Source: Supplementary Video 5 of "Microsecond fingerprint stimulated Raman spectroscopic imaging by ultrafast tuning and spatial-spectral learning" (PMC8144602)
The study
The authors build a fast, label-free stimulated Raman scattering (SRS) microscope that records a vibrational spectrum at every pixel, denoise the images with a trained neural network, and apply it to cancer cells, mouse brain slices and engineered bacteria.

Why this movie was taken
It is one of a set of chemical maps (protein, fatty acid, cholesterol) of living Mia PaCa-2 cells, a human pancreatic cancer line; the legend mentions no drug treatment. There is no dye or fluorescent protein. Green is the computed cholesterol channel: each denoised spectral stack (about 1550-1750 cm-1) was unmixed pixel by pixel against reference spectra, cholesterol being recognised by its sterol C=C band at 1669 cm-1. Brighter green means more signal assigned to cholesterol; cell outlines are not separately marked. Single panel, one stack every 1.8 s, printed clock 0.0 to 171.0 s. No scale bar is visible; the text gives a 200 x 200 µm field, but the methods give 200 nm pixels (about 40 µm across), so the scale is uncertain.

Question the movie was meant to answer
Where is the cholesterol signal in living cells, and does its distribution change over about 3 min?

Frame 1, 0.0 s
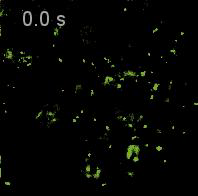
These living pancreatic cancer cells handle cholesterol as a traffic problem: they take it up in LDL, make it in the ER, put most of it into membranes, and esterify the excess through ACAT/SOAT for storage in lipid droplets. Lysosomes release free cholesterol from the LDL they digest. In other work, Mia PaCa-2 cells stored unusually large amounts of cholesteryl ester, and blocking ACAT-1 raised free cholesterol and caused ER stress (PMC5093084). The sterol C=C bond is present in both free and esterified cholesterol, so this map alone cannot separate droplets from sterol-rich endosomes or lysosomes. The movie asks whether these pools stay put, move or change over three minutes without drug treatment.

At the start, the paired 1650 cm-1 image shows roughly twenty crowded cells, many about a sixth of the field across. That fits a 200 µm field; 40 µm would make each cell only about 7 µm wide. The cholesterol signal takes two forms. Many puncta match compact bright bodies in that image, as droplets would. Larger patches, including a bright horseshoe, lie over broad, protein-rich cell centres, where protein's amide I band (near 1665 cm-1 in other work, PMC10316396) may be misread as sterol. No continuous plasma membrane outline appears; a single thin bilayer probably falls below detection, so dark regions are not sterol-free.

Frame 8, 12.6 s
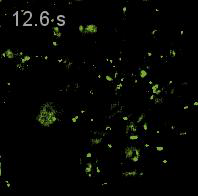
Over these 12 seconds the cells hold compact cholesterol stores in place while broader signal over their centres brightens and fades. Many small puncta stay near their starting places and match steady bright bodies in the paired 1650 cm-1 movie, as tethered or crowded lipid droplets would.

The larger patches change more. A faint trace in the upper part of the field becomes a bright cluster by 7 to 9 s and persists, and the broken patch at left fills into a rounded, granular group more than 20 µm wide. Cholesterol signal rises several-fold at both sites, yet the cells' total 1650 cm-1 signal there changes by only a few per cent. Many droplets arriving or coming into focus should brighten that signal too, so near-threshold assignment of a weak sterol spectrum is the likelier cause; synthesis this fast is implausible.

A bright strand near the centre is lost within 2 s with no change beneath it. The store at its end brightens around a droplet cluster that is already there, so transfer is not shown. The horseshoe fills in, then dims and reopens over the same unchanged cell centre.

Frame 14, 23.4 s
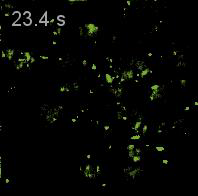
The cells keep their small cholesterol stores in place while the signal over cell centres comes and goes. The rounded group at left dims at 16 s, recovers by 18 s, then fades to sparse specks by 23.4 s, with no neighbouring compartment clearly gaining what it loses. The paired 1650 cm-1 movie shows this cell centre, and one compact droplet inside it, essentially unchanged throughout. Ester breakdown would leave the sterol C=C bond intact, and loss of many droplets from focus should dim the cell centre, so changing spectral assignment explains the fading better. Its grains keep no recognisable pattern between frames, also as flicker would.

The upper cluster falls to about half by 18 s, then recovers within 2 s, and the right-hand pool swells by 16 s before settling back. Meanwhile the droplet-like pair beside the left group and several puncta at lower right barely move, so the field has not shifted sideways. The pair lies at a cell edge, and the lower right puncta lie beyond the main cell bodies; they may be surface-attached or extracellular lipid, not intracellular droplets.

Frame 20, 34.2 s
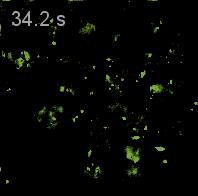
The cells regain cholesterol signal that seemed lost and lose it elsewhere, although their broader contents hardly change. The left group stays faint until about 30 s, then returns as separate clumps in the same place. The protein-rich centre of that cell stays equally bright at 1650 cm-1 whether the cholesterol signal is present or not. The return therefore probably reflects a weak sterol assignment rising above threshold again, not stores moving back.

The lower cluster fills in gradually, and the pool beneath it strengthens from about 29 s. In the protein map these lie over two dense masses inside one rounded outline, perhaps two nuclei or two tightly apposed cells. The central pools link up, then thin to specks by 34 s.

To their right, the signal fragments, then gathers within about 4 s into one compact, bright body. A strongly scattering droplet cluster is present there throughout, so the cholesterol haze changes around a standing store; joining or fusion is not shown. Small puncta near the lower cluster hold position, which argues against focus drift of the whole sample.

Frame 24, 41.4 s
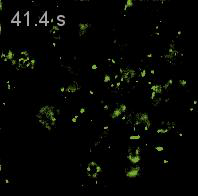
The cells show a cholesterol-poor core in the lowest left group, but it is not an empty space. The ring is clearest at 39.6 and 41.4 s. In the paired maps two compact, lipid-like bodies flank the core, and the core itself is as rich in protein as the rim. A vacuole or a cholesteryl ester droplet would not look like that, so the ring is probably two real droplets plus a fluctuating haze over the cell centre. The upper left group also opens around dark gaps; there several droplets are crowded together.

The compact body at right holds until 36 s, then breaks up by 37.8 s, while the droplet cluster within it keeps its brightness at 1650 cm-1. Its apparent break-up is therefore not droplet loss. The central pool rebuilds over about 5 s as its right-hand neighbour also strengthens, so simple transfer between those two is unlikely. The lower right cluster loses its upper part while the pool beneath brightens. No carrier crosses between them, and both protein-dense masses stay in place.

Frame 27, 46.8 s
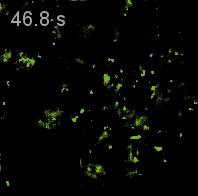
The cells keep compact stores still while the cholesterol signal around them is redrawn. The small body at upper centre enlarges and brightens steadily over about 5 s as the granular patch to its right disperses. Droplets already lie in that cell region at 1650 cm-1, and their total signal rises by only about 3% as the cholesterol signal grows by more than half. Organelles gathering there is therefore unlikely to be the main cause, and none is seen crossing the gap.

The lowest left ring stays open until 43.2 s, then strengthens on its right and becomes two unequal lobes by 46.8 s. The lobes coincide with the two flanking droplets, which persist while the fainter arcs joining them come and go.

The lower right pool fades step by step while the cluster above regains its upper arms by 45.0 s and then thins too, so lasting transfer is unlikely. The bar-shaped body just above barely changes. It lies in the narrow gap between cells, so it may sit on a cell edge or outside, and is best used as a focus landmark.

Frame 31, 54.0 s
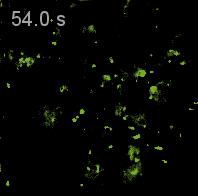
The cells show stronger cholesterol signal at several sites on the right while central ones weaken, again without a clear donor and recipient. The strand to the right of the upper centre body begins to fill by about 50 s and is compact and bright by 52 s. A dense droplet cluster was already there: its 1650 cm-1 peak is unchanged, and the area around it gains only a few per cent. The granular pool below gains a rounded core by 54.0 s over another standing cluster. The pool above the bar-shaped body fades to a faint, open mesh over the same seconds, so a uniform focus shift is unlikely.

The lower right cluster and the pool beneath both brighten until 50.4 s; the cluster then loosens as the pool beneath continues to strengthen. The upper centre body shrinks, so its earlier growth was temporary.

Motor transport cannot readily build these pools. Droplets in Huh-7 cells averaged about 0.07 µm/s (PMC3815211), or roughly 0.1 µm between stacks, whereas several pools here are 10 µm or more wide.

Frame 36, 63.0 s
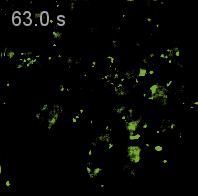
The cells now show cholesterol signal concentrated along one line on the right as several other pools loosen. The lower right cluster fills from separate arms into an almost solid block by 61.2 s, then thins slightly inside by 63.0 s. The cell beneath it does not change to match: its protein-dense centre and two compact lipid bodies remain, and total 1650 cm-1 signal stays level. Packing of droplets or a shift into focus should have brightened it, so the filling is probably a change in how much of that signal is assigned to sterol. The pool beneath is almost gone by 57.6 s, before the block is complete, but nothing is seen moving between them.

Above the steady bar-shaped body, a small remnant grows into a compact pool from 59.4 s. The pool to its upper left peaks at about 59 s and a faint arc spans the gap at 61.2 s. That order looks like transfer, yet 1650 cm-1 signal at the receiving site does not rise overall from 57.6 s. Meanwhile the central pool scatters into specks, so the loss is local.

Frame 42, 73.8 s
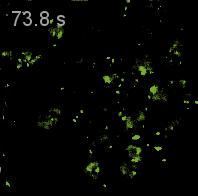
The cells loosen one dense patch of cholesterol signal while a ring re-forms elsewhere, so neither filling nor opening is a one-way process. The lower right block is most solid at 64.8 s, then opens step by step into a broken horseshoe by 73.8 s. Its opening exposes no vacuole: the centre stays rich in protein. The pool beneath returns from 66.6 s, then thins too, and no carrier is seen.

The lowest left group grows from a V into a U by 68.4 s and closes around a cholesterol-poor core by 72 s. The ring is about 15 µm wide and lies over one cell's protein-dense centre, with two persistent lipid bodies on its flanks. The whole ring is therefore probably too large for one droplet or endolysosome, and a nuclear-region location is plausible but unproven.

At upper centre, specks give way to one compact body between 70 and 73.8 s. Droplets are present there at 1650 cm-1, and the local signal rises only slightly so far. The nearby bar-shaped body rounds slightly but stays bright, consistent with a real small shape change.

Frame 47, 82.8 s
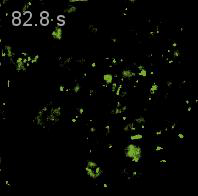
The cells strengthen a compact store at upper centre, one of the few changes here that the paired chemical signal partly supports. The cholesterol-bright body holds together throughout, and a droplet at that site becomes clearly brighter at 1650 cm-1 by 81 to 83 s. Local droplet clustering or movement into focus is plausible, although the cholesterol signal rises first and much more.

The lower right horseshoe begins to fill within 2 s and is a nearly solid body by 79 s, while the pool beneath fades to specks. This repeats the opposing change seen around 60 s, but across the whole recording these two sites show almost no consistent opposition, and the protein masses below them do not trade places. Back-and-forth transport is therefore unsupported.

The lowest left group distorts near 75 s, then settles into a clear ring from 79 s, with its flanking lipid bodies still in place. The bar-shaped body lengthens in both maps, from about 6 to 8 µm, so this change is real; rotation or alignment of small bodies could cause it. The pools just above it thin to a faint mesh.

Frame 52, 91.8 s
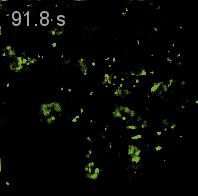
The cells retain a droplet store at upper centre even though its cholesterol signal falls abruptly. The compact body stays solid until 88.2 s, then is a few specks by 90.0 s. At 1650 cm-1 the droplets beneath it remain in place and just as bright, so they have neither left the focal plane nor come apart. The loss is mostly in the surrounding haze, a warning that a sudden fall in this channel need not mean cholesterol loss.

A faint patch near the right-hand body lengthens into an arc by 90.0 s, then partly breaks as the neighbouring pool enlarges toward it. No droplet can be followed across. The pool above the bar-shaped body spreads into an arch around a cholesterol-poor space, and the left group condenses from a faint mesh into an arch, both over cell centres that look unchanged.

The lower right block opens by 88.2 s and refills by 90.0 s without the pool beneath returning, further evidence against exchange. The lowest left ring distorts at 86.4 s but reopens between its two persistent flanking bodies.

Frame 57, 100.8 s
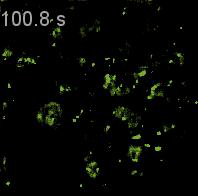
The cells, or the space just beside them, gain one small lipid-like body during these seconds. A punctum appears at the edge of the cell under the lower right block from 95.4 s and persists; its 1650 cm-1 signal rises at least twofold in the same frames. A droplet moving into focus, a surface body or an extracellular particle could do this, and the match shows what a real arrival looks like.

The larger patches lack that match. The left group shrinks to a compact upper patch at 93.6 s, then spreads into a broad, granular, rounded body by 99.0 s, while its cell centre stays level at 1650 cm-1. The two central pools fill from specks and nearly join by 100.8 s over droplets that keep their spacing, so fusion is not shown.

The lower right block is strong at 93.6 s, just as the pool beneath reappears. Both then break up, against simple exchange. By 100.8 s the block has reopened around a protein-rich, cholesterol-poor core. The lowest left ring stretches upward at 97.2 s yet regains its core, and the bar-shaped body barely changes.

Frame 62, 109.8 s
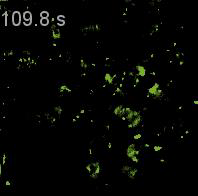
The cells show stronger cholesterol signal on the right while the large left pool drops out, so the balance again changes locally. The left group opens around a cholesterol-poor centre by 104.4 s, then fades to specks by 108 s. Its rim fades at nearly full width, and the cell centre itself does not dim at 1650 cm-1. A shell of droplets sliced at different levels would change both, so loss of sterol assignment near threshold is the better explanation. The lowest left core fills by 104.4 s and reopens within 2 s over a nearly constant cell centre, with its two flanking bodies still present.

The right-hand body thickens by 104 to 106 s and holds. A branched droplet cluster underlies it at 1650 cm-1, so the cholesterol shape follows a real store, but the amount of signal there has not risen to match. The upper central pool also condenses as its lower partner scatters, and a right limb completes an arch above the bar-shaped body.

The lower right block and the pool beneath both fade by 108 s and return together at 109.8 s, further evidence against exchange.

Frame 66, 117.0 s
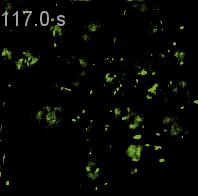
The cells bring several large cholesterol patches back into view while those on the right come apart. The left group regains a granular core by 113.4 s and spreads by 117.0 s, within seconds of fading. It returns over a cell centre that stayed in place and equally bright at 1650 cm-1, so the cell probably neither lost nor regained stores there. The upper left pair fills from 115.2 s among crowded droplets that persist.

A diffuse patch emerges at far right from 115 s where only faint specks lay. Small bodies in that cell also brighten a little at 1650 cm-1, so droplets shifting into focus may contribute, although the broader patch exceeds that change.

The arch above the bar-shaped body splits, partly rejoins at 115.2 s, then separates into clumps. The right-hand body narrows to a strand with a small piece below, close to the shape of the droplets beneath it. The lower right block becomes nearly solid as the pool beneath shrinks to a remnant; their joint return at 109.8 s argues against strict exchange. The bar-shaped body and nearby puncta hold steady, making whole-sample focus drift unlikely.

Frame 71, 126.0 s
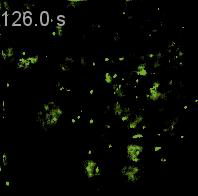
The cells show cholesterol signal returning to the lowest patches while several upper ones fade. The pool beneath the lower right block grows from a remnant at 120.6 s into a broad granular patch by 126.0 s. Its protein-dense mass does not brighten at 1650 cm-1 as the sterol signal rises about fourfold, so arrival of many droplets is unlikely. The block opens inside by 118.8 s, partly refills at 124.2 s and stays large as that patch grows, so it is not simply emptying into it.

The lowest left ring keeps its cholesterol-poor core until 124.2 s, then its left side thickens over the core by 126.0 s. The right-hand strand takes in or overlaps the piece below it by 122.4 s, then loosens into linked clumps, so no lasting fusion is shown.

The upper central pair and the far-right patch fade, while signal strengthens at the top edge, arguing against a simple focus tilt. The bar-shaped body shrinks briefly at 120.6 s. The punctum beside the block loses its cholesterol signal by 124.2 s yet remains visible at 1650 cm-1, so even small bodies can drop out of this channel without leaving.

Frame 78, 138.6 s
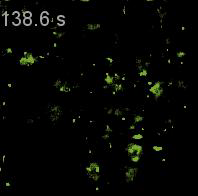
The cells show two cholesterol-poor cores opening at different times, so these patches fluctuate independently. The lower right block splits at 127.8 s and is a C around a dark core by 133.2 s; by 138.6 s it is an arch above a separate compact body, which is a lipid body already present there at 1650 cm-1. The lowest left ring instead fills to a solid patch by 129.6 s, then thins and regains its core by 138.6 s. Protein stays high through both cores, so they are not vacuoles, and shells of droplets are not needed to explain them. A single focus shift would not easily explain opposite changes in near neighbours.

The pools above the bar-shaped body briefly form an arch at 129.6 s, then separate. The right-hand strand breaks up by 133.2 s and forms a compact body from 135 s as the large left group fades to specks.

The small body beyond the block lengthens and brightens from 133.2 s, and its 1650 cm-1 signal rises with it. This change is therefore real, but the body lies outside the main cell outlines and may be surface-attached or extracellular.

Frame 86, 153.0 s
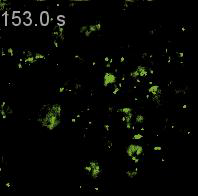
The cells regain the large left patch of cholesterol signal over several seconds, without a matching change in the cell beneath. Its specks thicken from about 144 s into a broad granular body, brightest at its lower end, by 153.0 s. Steady growth does not exclude flicker: in the raw recording, noise in the cell-free medium persists over about three stacks, or 5 s, through acquisition or encoding. The cell's 1650 cm-1 signal stays within about 3% throughout, so gathering or focal entry of many droplets is unlikely.

The lower right block closes around its core by 140.4 s, is solid at 144 to 145.8 s, then reopens by 147.6 s into a horseshoe. The pool beneath is bright while the block is solid and shrinks to a remnant after it opens, so neither appears to feed the other.

The lowest left ring breaks apart, then largely fills by 151.2 s, so its core recurs without being permanent. The right-hand body fragments by 144 s and partly regathers, while the upper central body becomes compact. The bar-shaped body stays put, arguing against whole-field drift.

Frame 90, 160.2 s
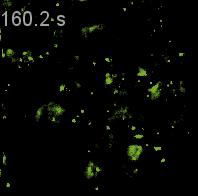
The cells show the large left cholesterol patch opening almost as soon as it fills. It dims to a broken mesh by 156.6 s, then returns as a bright upper lobe and a separate left limb around a cholesterol-poor gap by 160.2 s. The cell centre beneath remains one continuous protein-rich region, with its small droplet still in place, so neither the lobes nor the gap trace a stable organelle. Reassignment of a weak spectrum between protein and sterol would behave this way; frame to frame, the protein map tends to fall slightly where the cholesterol signal rises.

The lower right block closes its core as the pool beneath fades to a speck. No carrier is seen, and earlier joint changes argue against exchange. The lowest left group instead reopens its core from 154.8 s, ending as two unequal lobes centred on the two flanking bodies.

The upper central body narrows while its two right-hand neighbours become compact or enlarge around standing droplet clusters. The bar-shaped body and several small puncta hold position, so these changes do not show sterol gained or lost by the cells.

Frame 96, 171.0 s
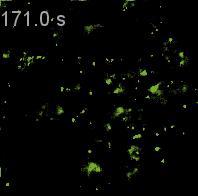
The cells end the movie as they began, with compact stores in place and a changing cholesterol haze over their centres. The large left patch rounds into a ring by 163.8 s, then drops within 2 s (165.6 to 167.4 s) to one small body and specks, while the cell's 1650 cm-1 signal stays level. The lowest left group closes around its core by 165.6 s, opens below into an arch, then fills in; the left flanking lipid body weakens at 1650 cm-1 over the same seconds, so some real droplet change may contribute. The lower right block stays solid until 163.8 s and hollows to a broken ring as its neighbour's core disappears, so the two fluctuate independently. The pool beneath returns while the block is still solid and thins at the end.

Above the bar-shaped body, a mesh spreads, then condenses into one compact body. The bar persists with small shape changes.

Over three minutes, then, compact lipid bodies mostly drift by a micrometre or two, and the broad patches change reversibly over cells that hardly change. Uncertain spectral assignment explains those patches better than organelle traffic, synthesis or loss.

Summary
Cells take up cholesterol in LDL, make it in the ER, place much of it in membranes and store the excess as esters in lipid droplets; lysosomes also hold sterol released from LDL. In these Mia PaCa-2 cells, the cholesterol signal had two parts. Small, recurring puncta mostly matched compact bright bodies in the paired 1650 cm-1 movie, probably lipid droplets, though endolysosomes are possible and some lay at cell edges or outside. Broad patches, 10 µm or more wide, lay over protein-rich cell centres and changed within seconds. The large left patch faded by 23.4 s, returned by 34.2 s, faded again by 108 s, rebuilt by 153.0 s and dropped to one small body and specks by 167.4 s. Its cholesterol signal differed about fourfold between dim and bright frames, while total 1650 cm-1 signal varied by about 2% and the protein map by about 3%. The lower right block and lowest left group opened and closed in the same way. Spectral assignment flickering near threshold, probably with protein's amide I band overlapping the sterol band, explains these reversals better than moving organelles, sterol synthesis or loss.

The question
The movie answers it partly. The most reliable cholesterol signal lies in scattered compact bodies, not in continuous plasma membrane outlines, though one thin membrane probably falls below detection. Those bodies mostly stayed within a micrometre or two, taking the field as 200 µm, which the cell sizes support; a few drifted 5 to 8 µm. The field showed no lasting shift and no sideways drift. Real changes included strengthening droplets at upper centre near 80 s, a punctum appearing beside the lower right cell at 95.4 s, and the brightening of an outlying body from 133.2 s, because 1650 cm-1 signal rose with each. The large reversible changes lacked that support. The map cannot identify the compartments, and apparent transfers between neighbours were inconsistent, with no carrier seen.

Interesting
1. Cholesterol-poor cores recur at two sites, often out of step (129.6 to 138.6 s). Protein is as high in the lowest left core as in its rim, which argues against a vacuole. Two persistent lipid bodies flank that core, so a ring can arise from two droplets plus fluctuating haze. Core filling weakly follows 1650 cm-1 signal, so some real change is possible. Fast z-stacks with nuclear and droplet markers could test this.

2. The left patch repeatedly returns to the same site because the same protein-rich cell centre stays there; tethered sterol stores are not needed to explain it. I am fairly confident of this, though a weak real sterol contribution from membranes is possible. Noise in the raw cell-free medium also persists for about 5 s, so gradual growth does not prove organelle movement. Imaging fixed cells, and unmixing repeated stacks with extra protein reference spectra, would measure the flicker directly.

3. Steady small stores sit beside changeable patches because they are different kinds of signal: compact lipid bodies against broad, weak assignment. Even a compact body can lose its cholesterol signal while it stays visible (124.2 s), so single-frame losses should be distrusted. Ester carbonyl signal near 1740 cm-1, read with the sterol band, could identify ester-filled droplets, though triglyceride also contributes; ACAT inhibition, which blocked cholesteryl ester accumulation in these cells in other work (PMC5093084), should shrink them.

